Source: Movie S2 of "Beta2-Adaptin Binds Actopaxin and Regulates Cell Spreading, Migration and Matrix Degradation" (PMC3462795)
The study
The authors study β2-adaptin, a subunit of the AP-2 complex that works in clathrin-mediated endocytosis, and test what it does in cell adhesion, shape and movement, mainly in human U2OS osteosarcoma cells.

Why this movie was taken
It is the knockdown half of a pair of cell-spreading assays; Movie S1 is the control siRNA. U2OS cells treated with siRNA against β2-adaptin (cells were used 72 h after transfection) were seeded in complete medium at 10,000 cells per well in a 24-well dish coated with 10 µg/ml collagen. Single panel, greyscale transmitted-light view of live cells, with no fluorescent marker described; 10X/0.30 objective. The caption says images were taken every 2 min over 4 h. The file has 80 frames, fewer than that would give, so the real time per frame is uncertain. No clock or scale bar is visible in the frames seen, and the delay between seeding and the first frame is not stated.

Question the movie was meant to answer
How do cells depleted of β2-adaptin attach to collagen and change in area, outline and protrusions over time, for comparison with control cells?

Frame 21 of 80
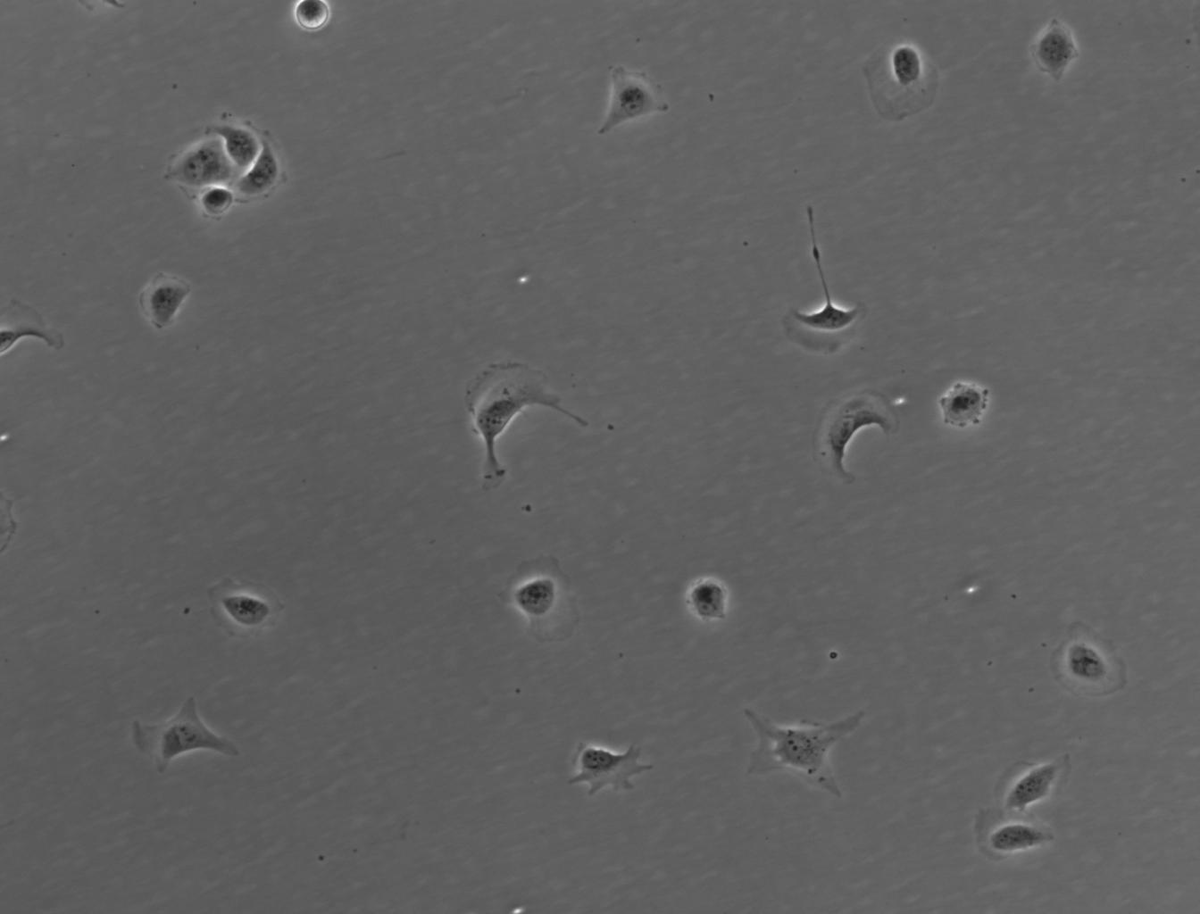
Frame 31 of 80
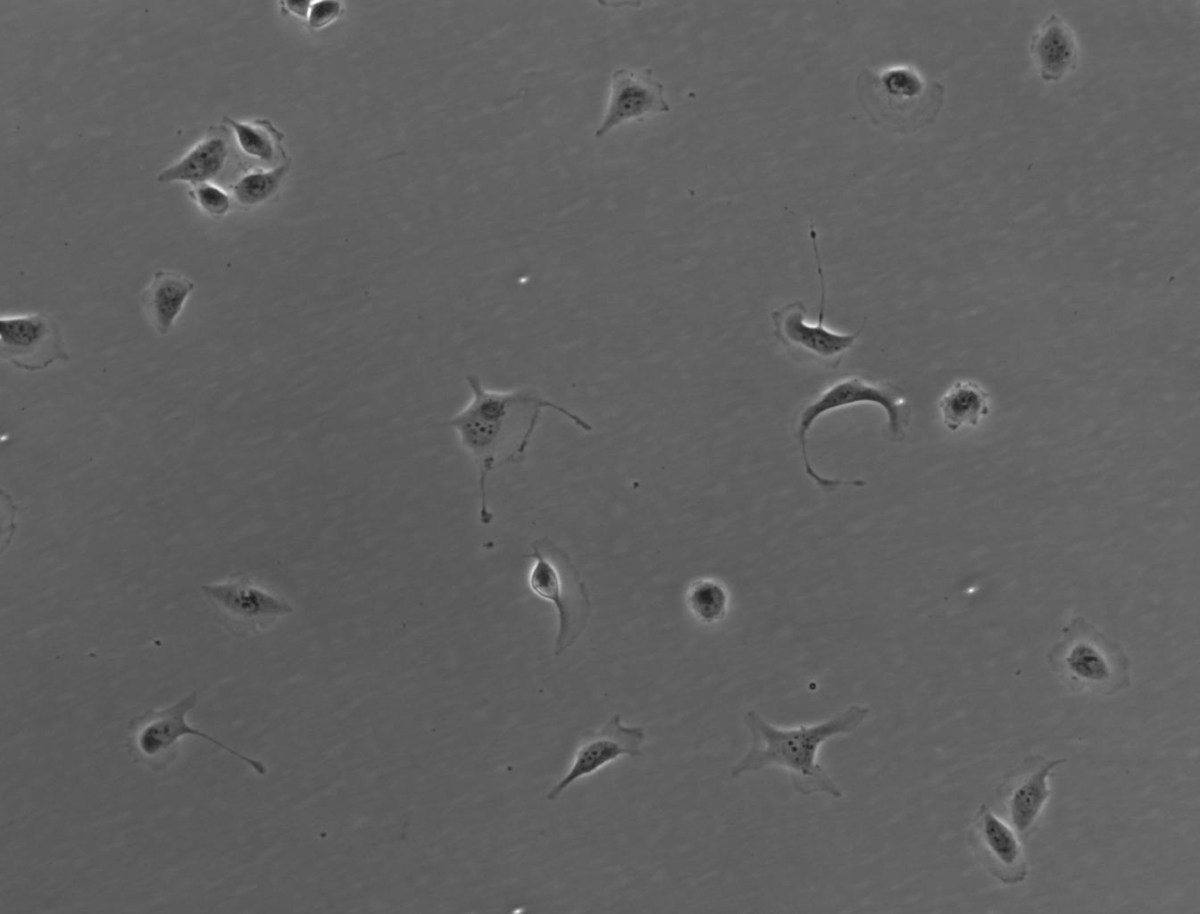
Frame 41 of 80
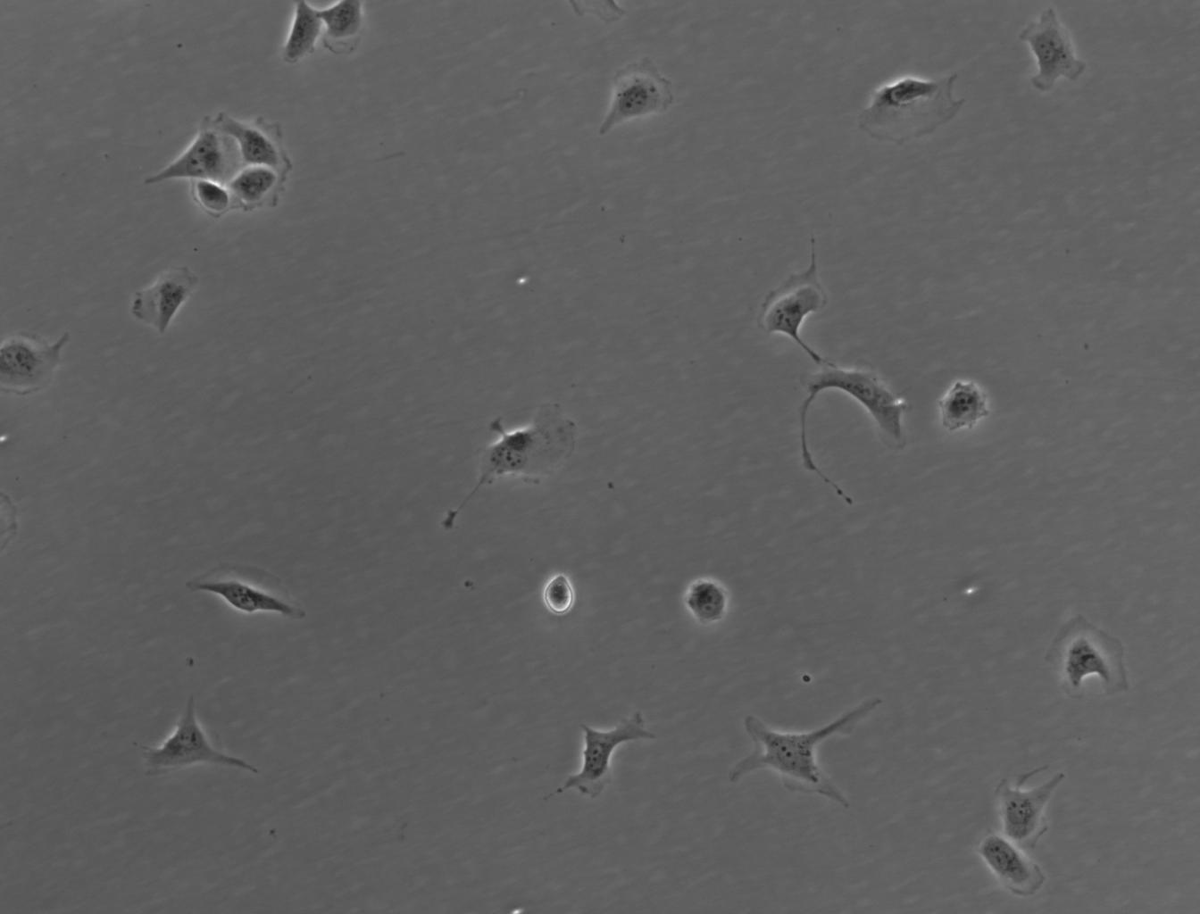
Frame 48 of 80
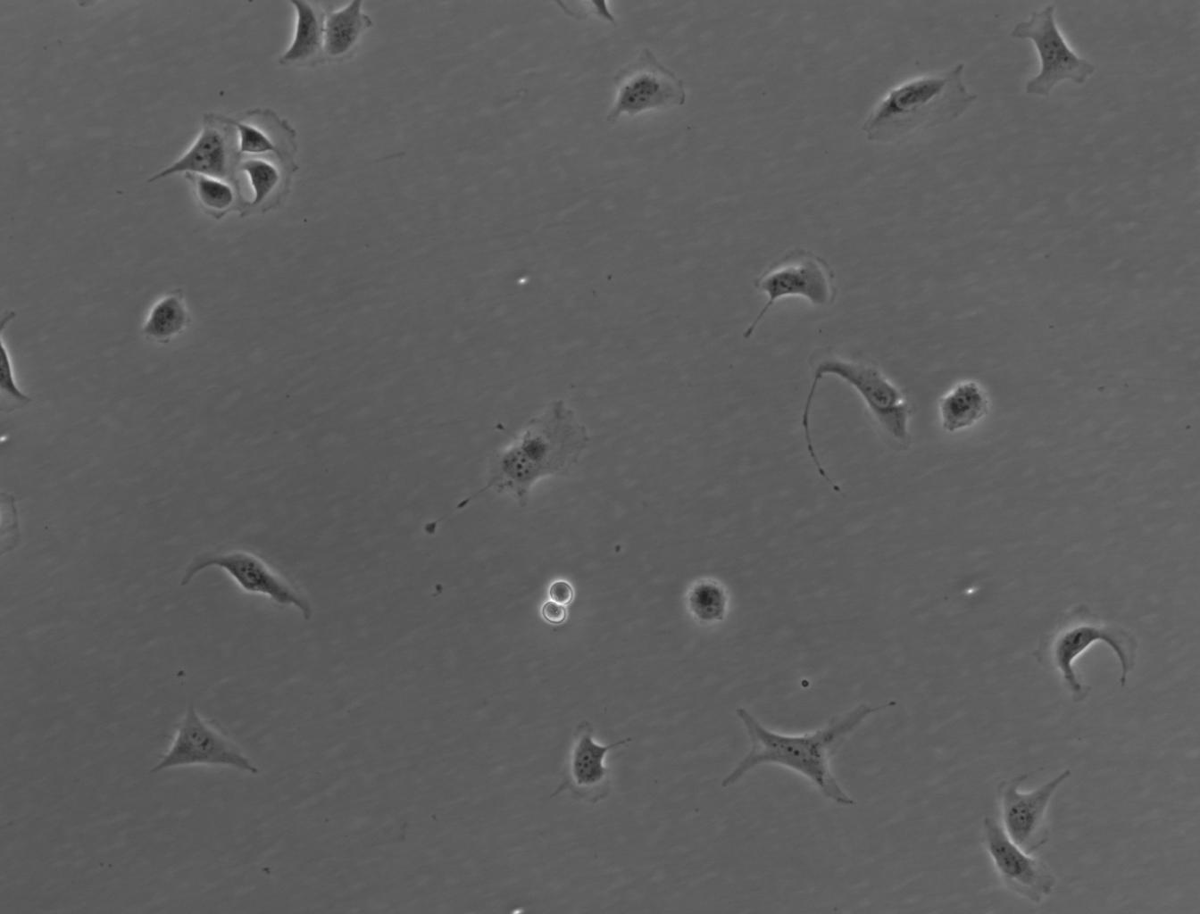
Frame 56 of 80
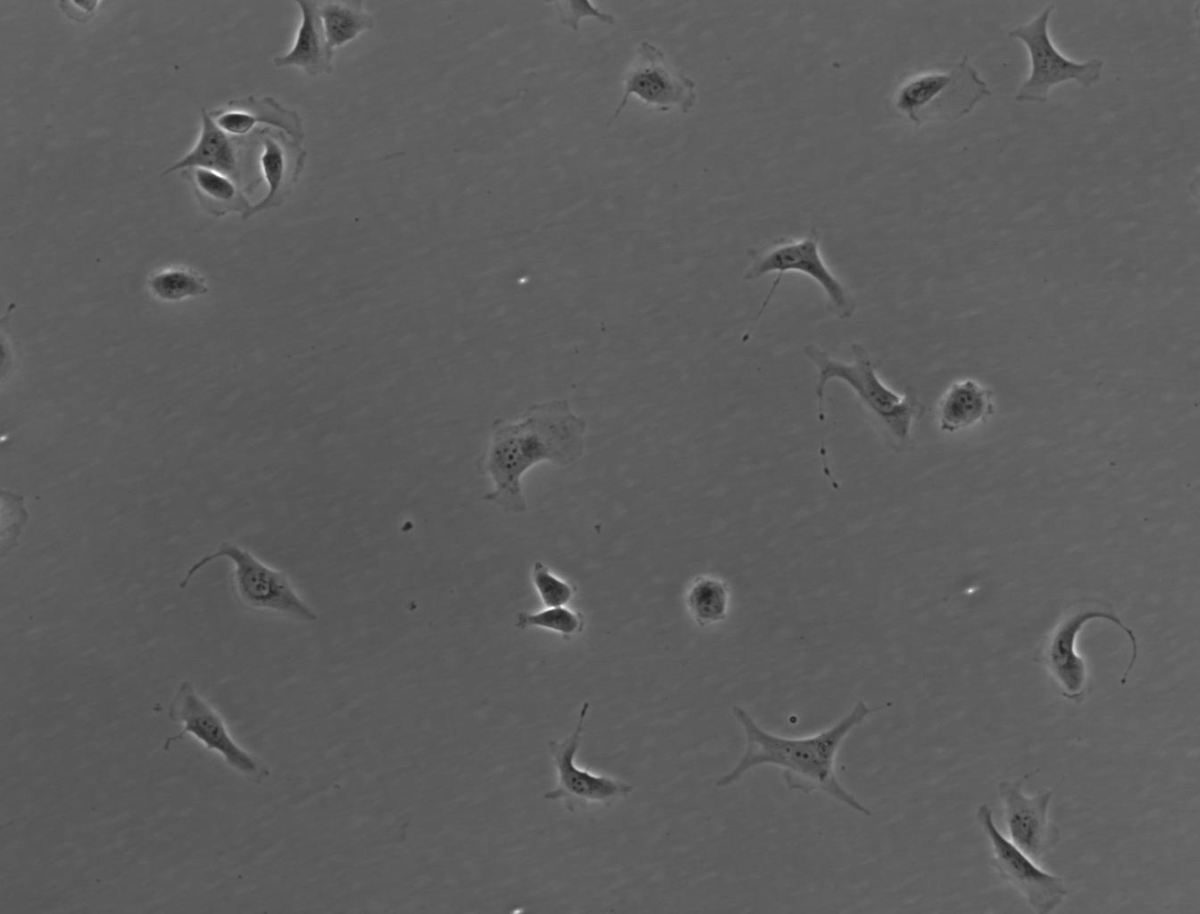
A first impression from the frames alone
Curved tails imply that the thread is held along its length, rather than only at its tip. Seen: the crescent cell's lower tail is a long smooth arc from about frames 28 to 50, then becomes a row of beads on a straighter line by about frames 55-59. Established: a thread under tension held only at its ends should be straight. Inference: the arc is probably pinned at many points, perhaps along the former edge of the retracting disc. Beads might then mark residual adhesion sites, and straightening would report their sequential release. This competes with pure tension-driven pearling and locates the slow step along the rim rather than at one foot.

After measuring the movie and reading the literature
Curved cell tails held beyond their tips
Two of seven thin tails measured in this movie keep the bent outline of the cell's recent edge for many frames, which suggests that something besides the tip holds them to the surface, although that attachment itself was not seen.

A crawling cell often leaves a thin retraction fibre. A taut string held only at its ends should be straight, so the first reader took a curved tail to mean attachment along its length, with beads as leftover attachment sites. Direct proof of attachment would need reflection or adhesion imaging, which this movie lacks. What follows is geometry.

The bend is real and uncommon: 2 of 7 measured tails in the knockdown movie have sag over chord of 0.15; the others have 0.02-0.09. In the crescent cell it falls from about 0.32 at frames 30-32 to 0.15-0.21 over 33-49, and 0.03 at 59.

Both bent tails preserve a late cell edge. The crescent arc lies within about 1-3 px of the outlines at frames 36-38, but its upper part lies 15 px outside the frame-20 disc. The lower-right arc lies 1.4-4.1 px from the outlines at frames 46-52 and 9-14 px from earlier ones at 38-42. So the 'original disc' is wrong for the crescent, and 'recent rim' fits 2 of 2.

Is something holding the thread between its ends? In the crescent cell, a bend of 18-26 degrees stays at the distal bead in 6 of 6 frames (51-56), with the rest nearly straight, as measured from bead centres alone. That argues for an interior hold. The second cell does not show it: its arc is smooth in 6 of 7 frames, which slack or a stiff core would explain as well. Holding is also not rigid, since the crescent's thread glides by up to 20 px.

The bead evidence is mixed. In the crescent cell, beads appear while the thread is curved, some move, and two merge, like the mobile swellings described on tubes (PMC9950420). Yet its distal bead coincides with the kink more than random placement would (4.5 v 9.5 px, frames not independent), and the second cell's beads stay still over frames 60-66. Bead-by-bead release is not supported: rows reach half their motion together at 50-53, and the shared pattern exceeds that of simulated zippers.

The control movie gave only two valid traces, one straight and one short and curved, so nothing here is tied to beta2-adaptin. The paper does not discuss tails (Figures 1-6 and S1). Integrin-anchored retraction fibres with hardly any AP2 are already described (PMC10920918). This remains a modest new geometric case of a known structure, with cause untested.

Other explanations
1. Slack thread, straightened as membrane is drawn into beads and body (about 20%). For: crescent contour shortens from ~115 px (frame 48) to ~96 (58), and the motion is collective; smooth arc in the second cell. Against: near-immobility of the arc for about 10 frames and the sharp persistent bend at 51-56. Debris was seen to drift in the medium, but flow was not measured.
2. Bent stiff core, actin or intermediate filaments (about 15%). For: near-circular arc at 44-46; smooth arc in the second cell in 6 of 7 frames. Against: the abrupt corner loss at 31-33 and the single bend after 51 in the crescent cell. Not testable without labels.
3. The bend at the distal bead could reflect a local stiff or thick spot there rather than a hold on the collagen: not excluded (within the remaining ~5% with other causes).
4. Tension-driven pearling of beads: compatible with the main view in the crescent cell (beads move, merge); less clear in the second cell, where beads are still.
5. Stage drift or repeated frames: rejected.

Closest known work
Nearest, opened in passages: PMC10920918. It says retraction fibres are thin tubular membrane extensions anchored to the substratum via integrins, with alphaVbeta5 integrin prominent and hardly any AP2. Same: fibre anchored to substrate. Left as new: only the live geometry (arc keeps the late rim; residual bend at one bead in one cell).
PMC9950420, opened in passages: swellings on retraction fibres; tension jumps on tubes make swellings at random sites that can move along the tube. Same: mobile beads (crescent). Differs: no curved fibres in the passages read.
PMC7617726, opened in passages: review; broken fibres pearl; integrins are concentrated under migrasomes. Same: a bead could be an adhesion, as with the distal bead and the still beads of the second cell. Differs: no arc or straightening.
PMC10397319, not opened (opening of abstract): integrin recruitment at migrasome sites.

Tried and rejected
Original disc outline as the source of the arc: rejected in the crescent cell. Clean zipper release: not supported. 'All beads slide': my own first wording, now narrowed, because beads in the second cell are still. 'Kink-bead coincidence is not significant': my first wording, replaced by a null test. Interior kink as a general feature: fails in the second cell. First crop of the lower-right cell was misplaced, redone. Two control traces failed. Sub-pixel centreline wobbles between beads at 56-58; bead-only angles avoid this. Trace ends were set by hand. Searches on curved, zippering or sliding fibres gave no direct match.

